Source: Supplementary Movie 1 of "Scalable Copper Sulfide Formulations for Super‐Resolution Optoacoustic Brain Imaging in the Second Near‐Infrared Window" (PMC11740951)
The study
The authors make copper sulfide nanoparticles and larger copper sulfide-carrying microparticles as contrast agents, and test them for optoacoustic imaging (pulsed light in, ultrasound out) of blood vessels in living mice.

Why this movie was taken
It follows an intravenous bolus of PEG-coated copper sulfide (PEG-CuS) nanoparticles, about 10 nm wide, in the brain. A female athymic nude mouse under isoflurane was imaged through the scalp with a spherical ultrasound array and 1064 nm laser pulses, where haemoglobin absorbs weakly. The dose was 100 µl at 36.35 mM into the tail vein. There is one panel: a 3D view of the head region inside a white wireframe box, which appears to mark the imaged volume. Colour appears to run from black through red and orange to yellow with rising optoacoustic signal; no colour bar is shown. Signal can come from blood as well as particles. There is no clock, scale bar or injection mark; the paper describes the system as 200 Hz, but the playback rate is not given.

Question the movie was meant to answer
Does the optoacoustic signal in the brain change around the injection, and if so where and when?

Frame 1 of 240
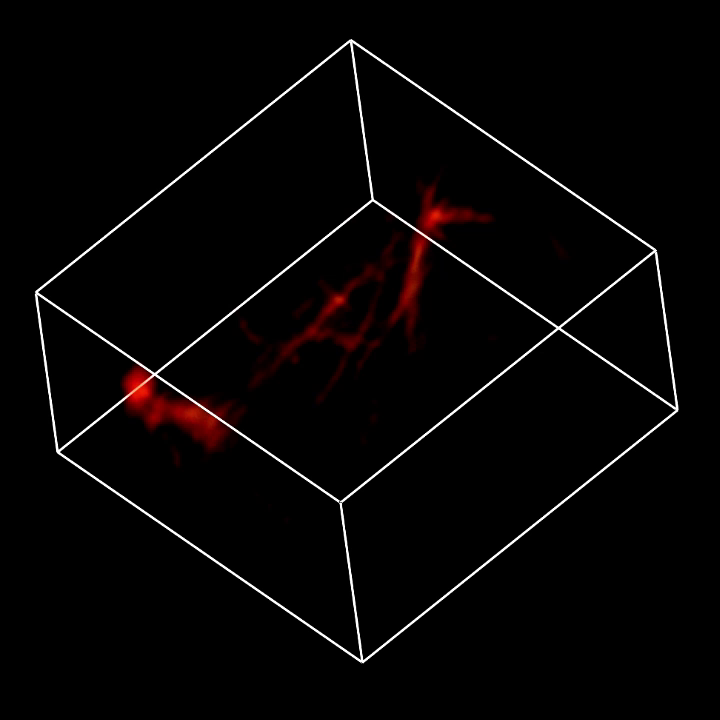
The blood vessels of a mouse head are filmed here, in and beneath the scalp. Blood reaches the brain through arteries at its base and drains largely through cortical veins into dural sinuses under the skull, while scalp vessels form a separate overlying bed. Any absorber in these vessels turns a laser pulse into slight heating, expansion and ultrasound. At 1064 nm haemoglobin absorbs weakly, so blood should be a faint source. PEG-CuS absorbs strongly there, and its PEG coat generally slows protein binding and uptake by liver and spleen macrophages. A tail-vein bolus must pass through the right heart, lungs and left heart before reaching the head arteries, then capillaries and veins. The experiment asks whether that arrival raises the signal, where, and for how long.

At this moment only a sparse set of vessels stands out: a thick trunk that forks at both ends, a finer branching network beside it, and a broad, stronger patch at the opposite edge of the volume. The trunk could be a large draining vein or sinus, and the patch pooled blood or other absorbing tissue, but neither can be identified securely. The generally weak signal fits haemoglobin before the bolus arrives, though one unmarked frame cannot prove it.

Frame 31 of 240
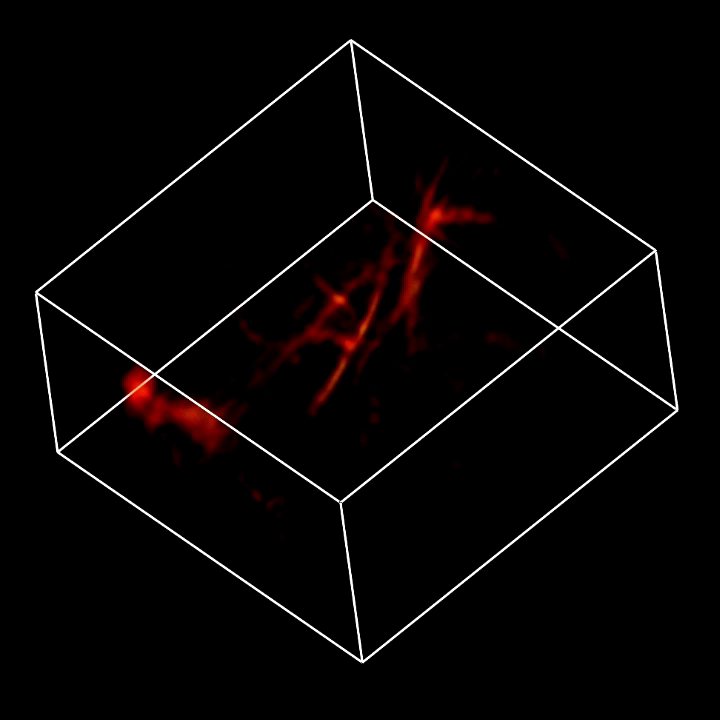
PEG-CuS has probably begun to reach the head, and it is filling some vessels before others. One slender vessel in the branching network, barely visible at first, holds steady for about ten frames, then strengthens continuously from about frame 13 until it is roughly four times its starting strength. A short side branch at the nearby bright junction, the junction itself, the thin upper branches of the trunk and faint distant spots also emerge, while the main length of the trunk does not gain.

The broad patch is equally unchanged. Two strong absorbers that stay level while a thin vessel climbs argue against a general rise in laser energy, and suggest that trunk and patch hold either static absorber or blood the bolus has not yet reached. Early, selective filling would suit an artery on first pass, but the vessel rises along its whole length without a resolvable front, so neither flow direction nor arterial identity is established. Vessel dilation or higher oxygenation could add some signal, since oxyhaemoglobin absorbs more than deoxyhaemoglobin at 1064 nm, but such a sustained rise fits a strong absorber entering plasma better.

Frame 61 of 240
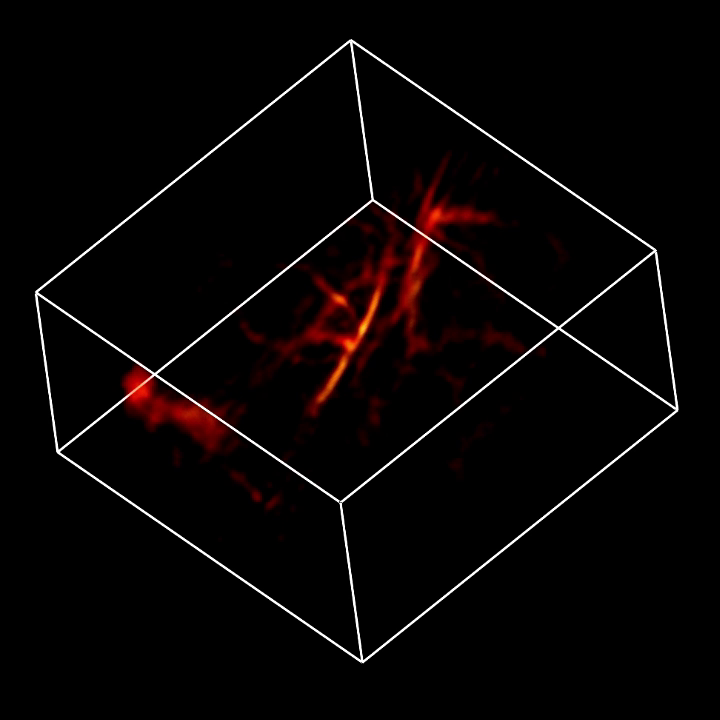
PEG-CuS is probably building up in the circulating plasma, and the trunk now begins to receive it while the slender vessel is still filling. The slender vessel more than doubles over the interval and remains continuous along its length. The trunk, level until then, starts to climb at about frame 47 to 50 and its lower half has gained roughly half again by frame 61, with a smaller gain in its upper side branch. That lag of some 35 frames behind the slender vessel is the first hint that the trunk lies later on the path of the blood, as a draining vein would.

A branching chain running outward from the trunk's lower fork, only hinted at earlier, becomes traceable ahead of the trunk's own rise, and fine twigs appear around the network and upper trunk. These vessels were presumably carrying blood all along; what changes is how strongly that blood absorbs, so their appearance need not mean new flow.

The slender vessel has not yet peaked, so a short bolus and a prolonged injection both remain possible. The gain stays in line-like vessels with no spreading haze, as expected of particles held within vessel walls. The broad patch still does not rise: it is either static tissue or a bed the particles reach late.

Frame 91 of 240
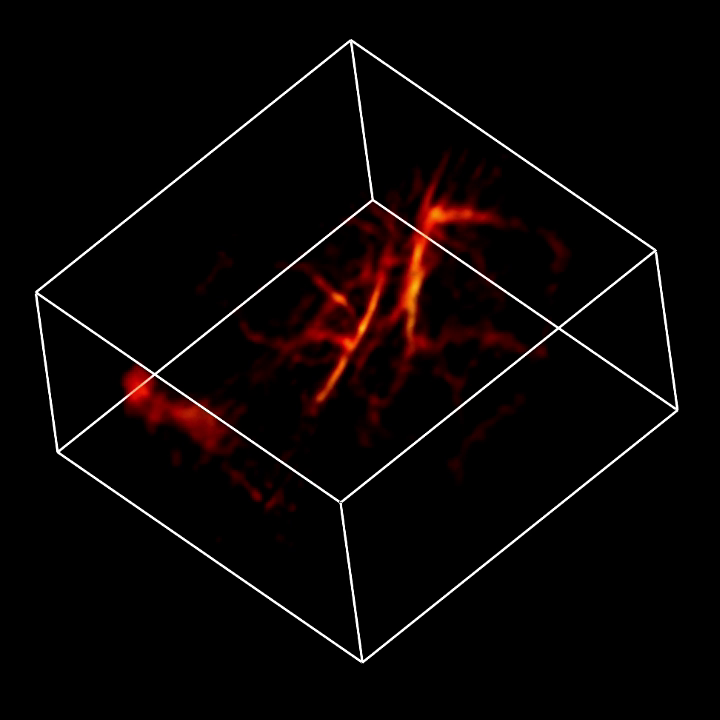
PEG-CuS-laden blood has probably now crossed capillaries and is collecting in draining veins, because the dominant signal passes from one vessel to another. The slender vessel reaches its maximum and holds it from about frame 65 to 83, then loses about a tenth by frame 91. The trunk, already rising, now climbs fastest, most along its lower half, overtakes the slender vessel at about frame 85 and then pauses briefly. Its upper side branch rises with it, the chain and fork at its lower end keep strengthening, and a curved vessel beyond the side branch and a fine vessel beyond the lower chain become traceable.

An early vessel levelling off while a later one rises fits artery-then-vein transit, with the trunk perhaps a dural sinus such as the superior sagittal; in mice given an indocyanine green bolus, a large vein likewise peaks after the cerebrum (PMC3485229). Separate scalp and brain beds filling at different speeds could also produce this order. Different courses in neighbouring vessels argue against laser drift as the cause of the rise. The slender vessel's small dip could be the end of a first-pass peak, but because the trunk's climb pauses at the same time, a slight loss of light over both is possible too. The broad patch remains nearly constant.

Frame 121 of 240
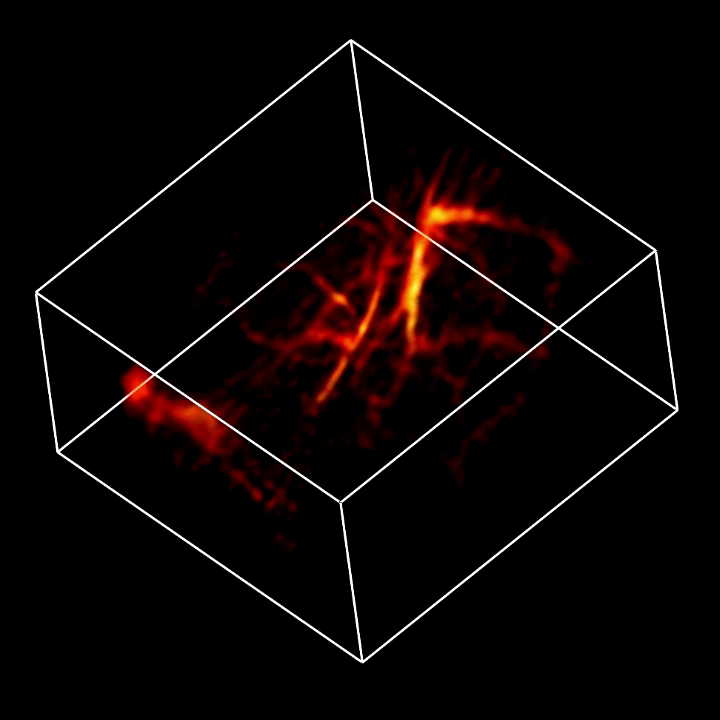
PEG-CuS is probably still loading the later vessels, with blood in the trunk now carrying the stronger absorber load. After its brief pause the trunk strengthens by about two fifths along its lower half, and its upper side branch and the curved vessel beyond it follow, making that route more continuous. The chain and fork at the trunk's lower end gain as well, so this whole group keeps rising together, as tributaries and a shared drain would.

The slender vessel does not go on falling: it recovers most of its earlier dip by about frames 105 to 117, just short of its first maximum. A second, lower hump is what recirculation of a bolus produces, and in mouse heads indocyanine green shows a first peak followed by recirculation peaks (PMC3485229). A passing loss of light over the slender vessel and trunk would look similar, so this reading is only probable. Either way the vessel stays close to its maximum, so particles have clearly not washed out of it.

Faint twigs become more visible around the network, probably as small vessels carry more absorber. From about frame 100 the broad patch begins to gain, more on its inner side than its outer side, and spots beside it emerge. It therefore includes perfused tissue that particles reach late.

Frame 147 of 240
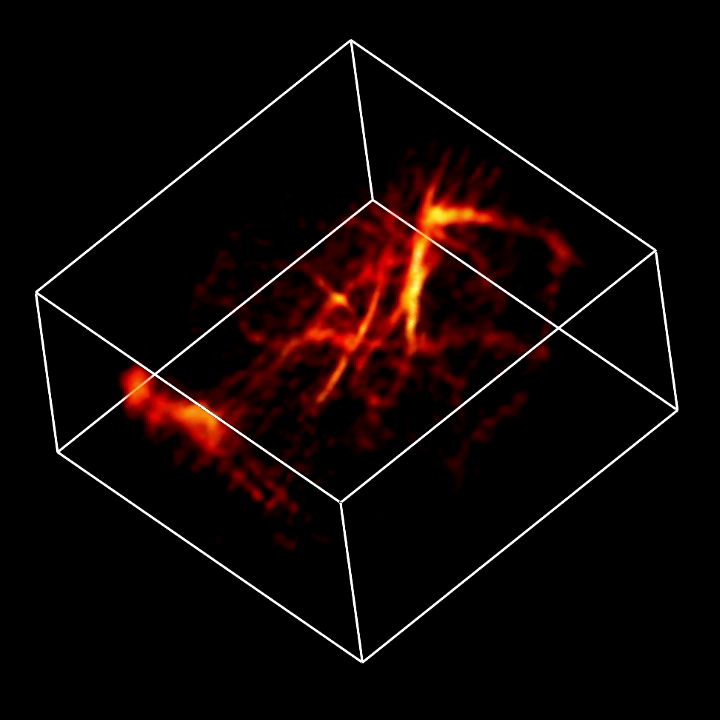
PEG-CuS is probably spreading from the main conduits into slower-filling, smaller vessels as the bolus disperses and mixes with circulating blood. The lower trunk gains less than a tenth and reaches its plateau by about frame 145, its upper part and side branch gain somewhat more, and the curved vessel beyond them rises by about half. The strongest relative gains move to the finer network: the branch crossing the slender vessel brightens and extends toward the broad patch, and faint twigs fill in on both sides.

The broad patch now strengthens clearly and steadily through the interval, its inner side by more than half, as do the spots along its edge. This supports a perfused, late-filling bed rather than purely static absorber. Longer or slower paths, perhaps through scalp or muscle, could delay it; in mouse heads, extracranial muscle also peaks after the cerebrum (PMC3485229).

The slender vessel stays level within its fluctuations and the chain from the trunk's lower fork gains only slightly, so a uniform laser rise is unlikely. The faint mesh between vessels could be unresolved microvessels or reconstruction clutter; it does not demonstrate leakage into tissue.

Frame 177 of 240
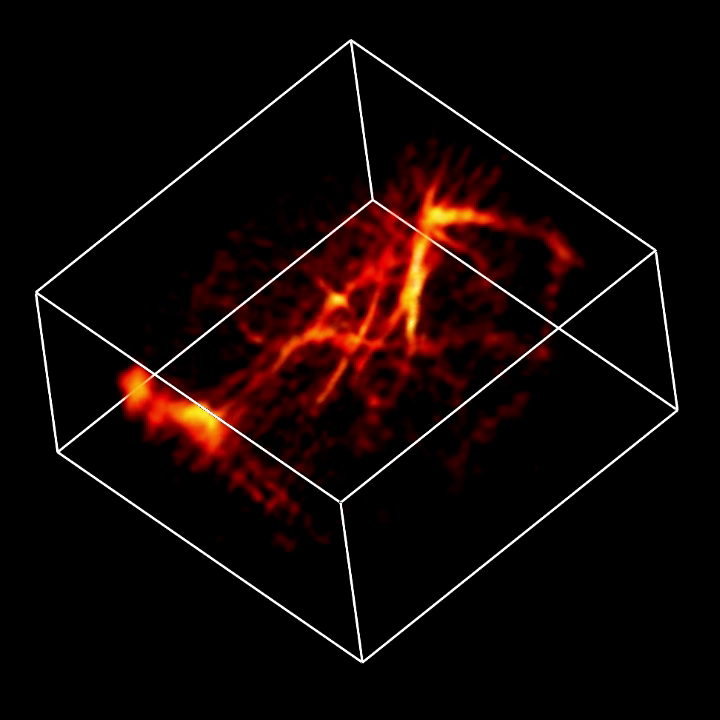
PEG-CuS is probably still loading the late, slow-filling beds, while the main conduits have stopped gaining. The broad patch continues the steady climb already under way, without a pause, and rivals the trunk by frame 177, although its rise begins to slow after about frame 170. Over the same period the branch crossing the slender vessel gains by nearly half along its length, and the fine strands between it and the patch become more continuous. A link from this branch to the bright junction above it also emerges. These strands could feed the patch or drain it; no travelling front shows which.

The trunk holds its plateau and the slender vessel weakens by about a tenth, so neither a laser rise nor a fresh pulse of absorber through that early route readily explains the gain. Long, dispersed transit paths fit better, perhaps in scalp or muscle. Slow vasodilation under isoflurane, which would add blood volume, or local particle retention could contribute. The slender vessel's residual signal, still far above its starting level, suggests that mixed blood retains particles.

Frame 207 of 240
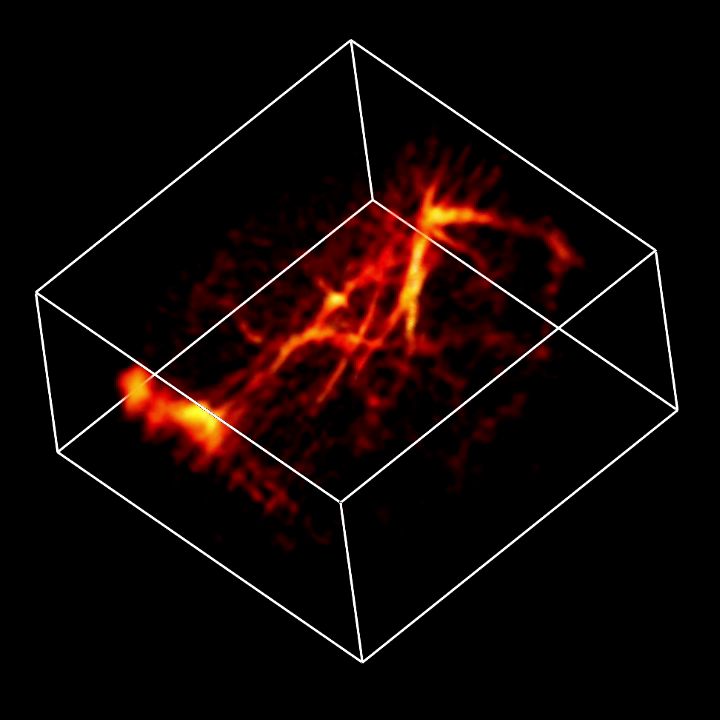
PEG-CuS is probably approaching a more even distribution through the circulating blood, with the early-filling vessels now losing a little while the late ones still gain. The trunk passes its maximum and loses about a tenth along its length, the fork and chain at its lower end fall with it, and the slender vessel declines by a similar fraction, clearest in its lower half. The trunk's upper side branch stays at its plateau. The late-filling routes continue upward: the link between the bright junction and the crossing branch becomes more continuous, the strands toward the patch and the fine mesh beside the trunk fill in, and the broad patch rises modestly, much less than before.

These opposite trends fit the tail of bolus dispersion better than a new pulse of absorber. Newly absorbing blood in overlying tissue could also take light from the slender vessel and trunk, so their fall need not be loss of particles. Most of the trunk's added signal persists, as expected if PEG-coated particles remain in blood, though clearance cannot be judged without a time scale. The slowing patch suggests its bed is nearing equilibrium; continued particle retention there remains possible, but would predict further rise as the vessels fade.

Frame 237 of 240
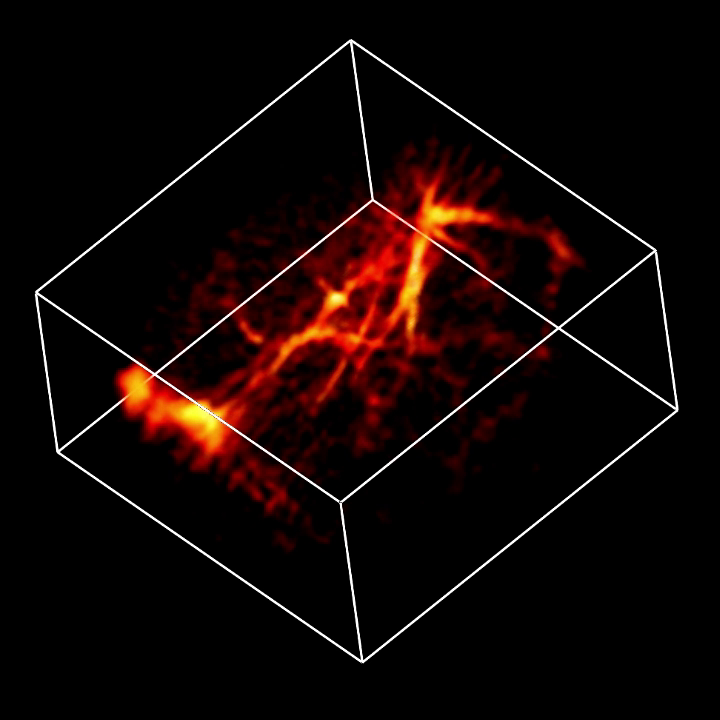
PEG-CuS is probably close to evenly mixed in the circulating blood, because the head vessels barely change over this interval. The slender vessel has stopped fading and holds level, well above its starting strength; the upper trunk and its side branch hold too, and only the lower trunk and its fork lose a further few per cent. The clearest gain is in a short curved vessel on the far side of the branching network, which strengthens steadily by about a third and suits a late-filling side path. The strands toward the patch gain about a tenth, the bright junction and its mesh only slightly. Vessels still differ in strength, but calibre, depth and light reaching them would maintain this even with equal particle concentration.

The broad patch gains very little and is level by about frame 225, giving little support for continued local retention, though slow uptake remains possible. Overall, the signal rises in an ordered sequence of early, later and slow-filling vessels, then stays raised. This fits bolus arrival followed by persistence in plasma, but without an injection mark, clock or uninjected control, it cannot establish transit or clearance times, or prove that every gain comes from particles.

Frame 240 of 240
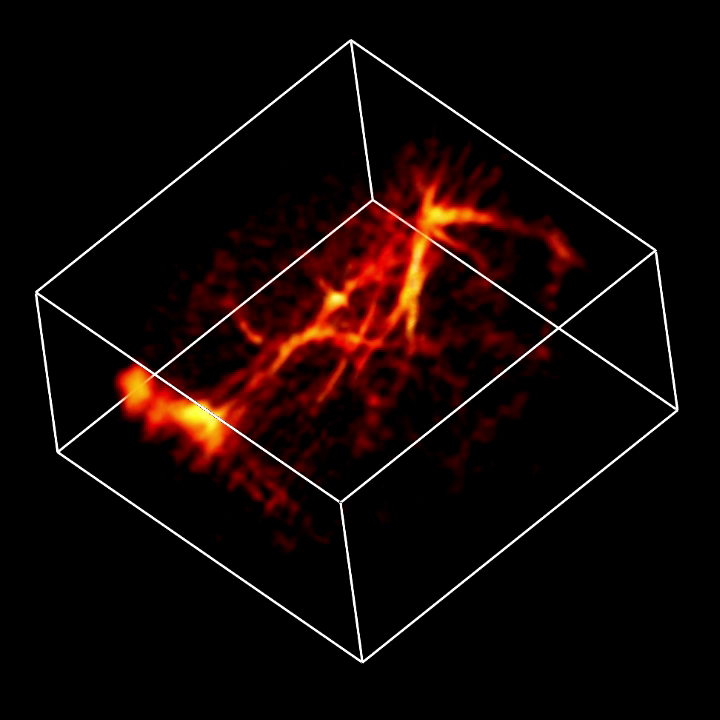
The head vessels do not visibly change over these last three frames: the trunk and its upper branch, the faded slender vessel, the late-filling network and the broad patch all hold their strength. This fits PEG-CuS close to evenly mixed in circulating blood, with supply and removal nearly balanced over so short a step, but three frames are too few to test slow clearance by liver and spleen or slow retention in the patch.

The movie therefore ends with the signal raised above its start in every vessel group. The early fillers are past their peaks, the slender vessel and the trunk's lower fork by about a quarter and the lower trunk by about a seventh, while the patch, the bright junction and the crossing branch end at or near their highest. Persistence of particles in plasma remains the likeliest reason, although a lasting change in blood volume or oxygenation could contribute. Return toward baseline, and so circulation lifetime, lies beyond this recording.

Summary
Blood carries injected PEG-CuS from the tail vein through heart and lungs to the head, where particles absorb 1064 nm light more strongly than haemoglobin and should raise each vessel's signal as they arrive. At frame 1 only the trunk, a faint network and the broad patch stand out. One slender vessel strengthens from about frame 13, peaks between about frames 65 and 83, dips and partly recovers by 117, then declines to about three quarters of its peak by 207. The trunk stays level until about frame 47, overtakes the slender vessel at about frame 85, holds a plateau from about 145 to 180 and then loses about a tenth. The crossing branch and patch fill later, the patch rising steadily from about frame 100, slowing after 170 and level by about 225. This order probably reflects first arterial passage, venous drainage, then slow beds, followed by mixing of long-circulating particles in plasma. Vessel identities remain unproven, and changing blood volume or oxygenation could contribute. Real times cannot be given without a clock.

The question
Partly answered. The optoacoustic signal clearly rises, and in an ordered way: first in the slender vessel (frames 13 to 65), next in the trunk and its upper branch (about 47 to 145), then in the crossing branch, fine network and patch (mostly 100 to 207). It remains raised in every vessel group at frame 240, although the slender vessel and the lower trunk have fallen below their peaks. Different courses in neighbouring vessels, and a trunk and patch that stay level while the slender vessel quadruples, argue against laser drift alone. However, without an injection mark or clock, the rise cannot be timed against injection. Without an uninjected control, particles are the likeliest cause but not the only one. Scalp and brain vessels also cannot be separated securely.

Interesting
First, the slender vessel peaks, dips by about a tenth and nearly recovers before its slow decline. This could be a first pass followed by recirculation, as seen with indocyanine green in mouse heads (PMC3485229). The trunk's climb pauses during the dip, however, so a shared loss of light could explain it, and shadowing by overlying blood could explain the later fall. Confidence is low to moderate. Time-stamped curves with recorded pulse energy, from repeat injections, would distinguish these.

Second, the patch and crossing branch load long after the trunk. They may belong to a slow scalp or muscle bed, or the patch may retain particles; its levelling by about frame 225 gives retention little support. Confidence is high for the delay, low for its cause. Depth-registered anatomy, hours of follow-up and copper measurement in perfused tissue would test this.

Third, the chain from the trunk's lower fork begins to rise before the trunk, gains until about frame 144, then fades by about a fifth, much as the lower trunk does. It may be a tributary delivering early venous blood to the trunk, or a separate early vessel that merely overlaps it in projection. Confidence is low. Rotated views and per-vessel arrival maps after repeat injections would show whether they connect.

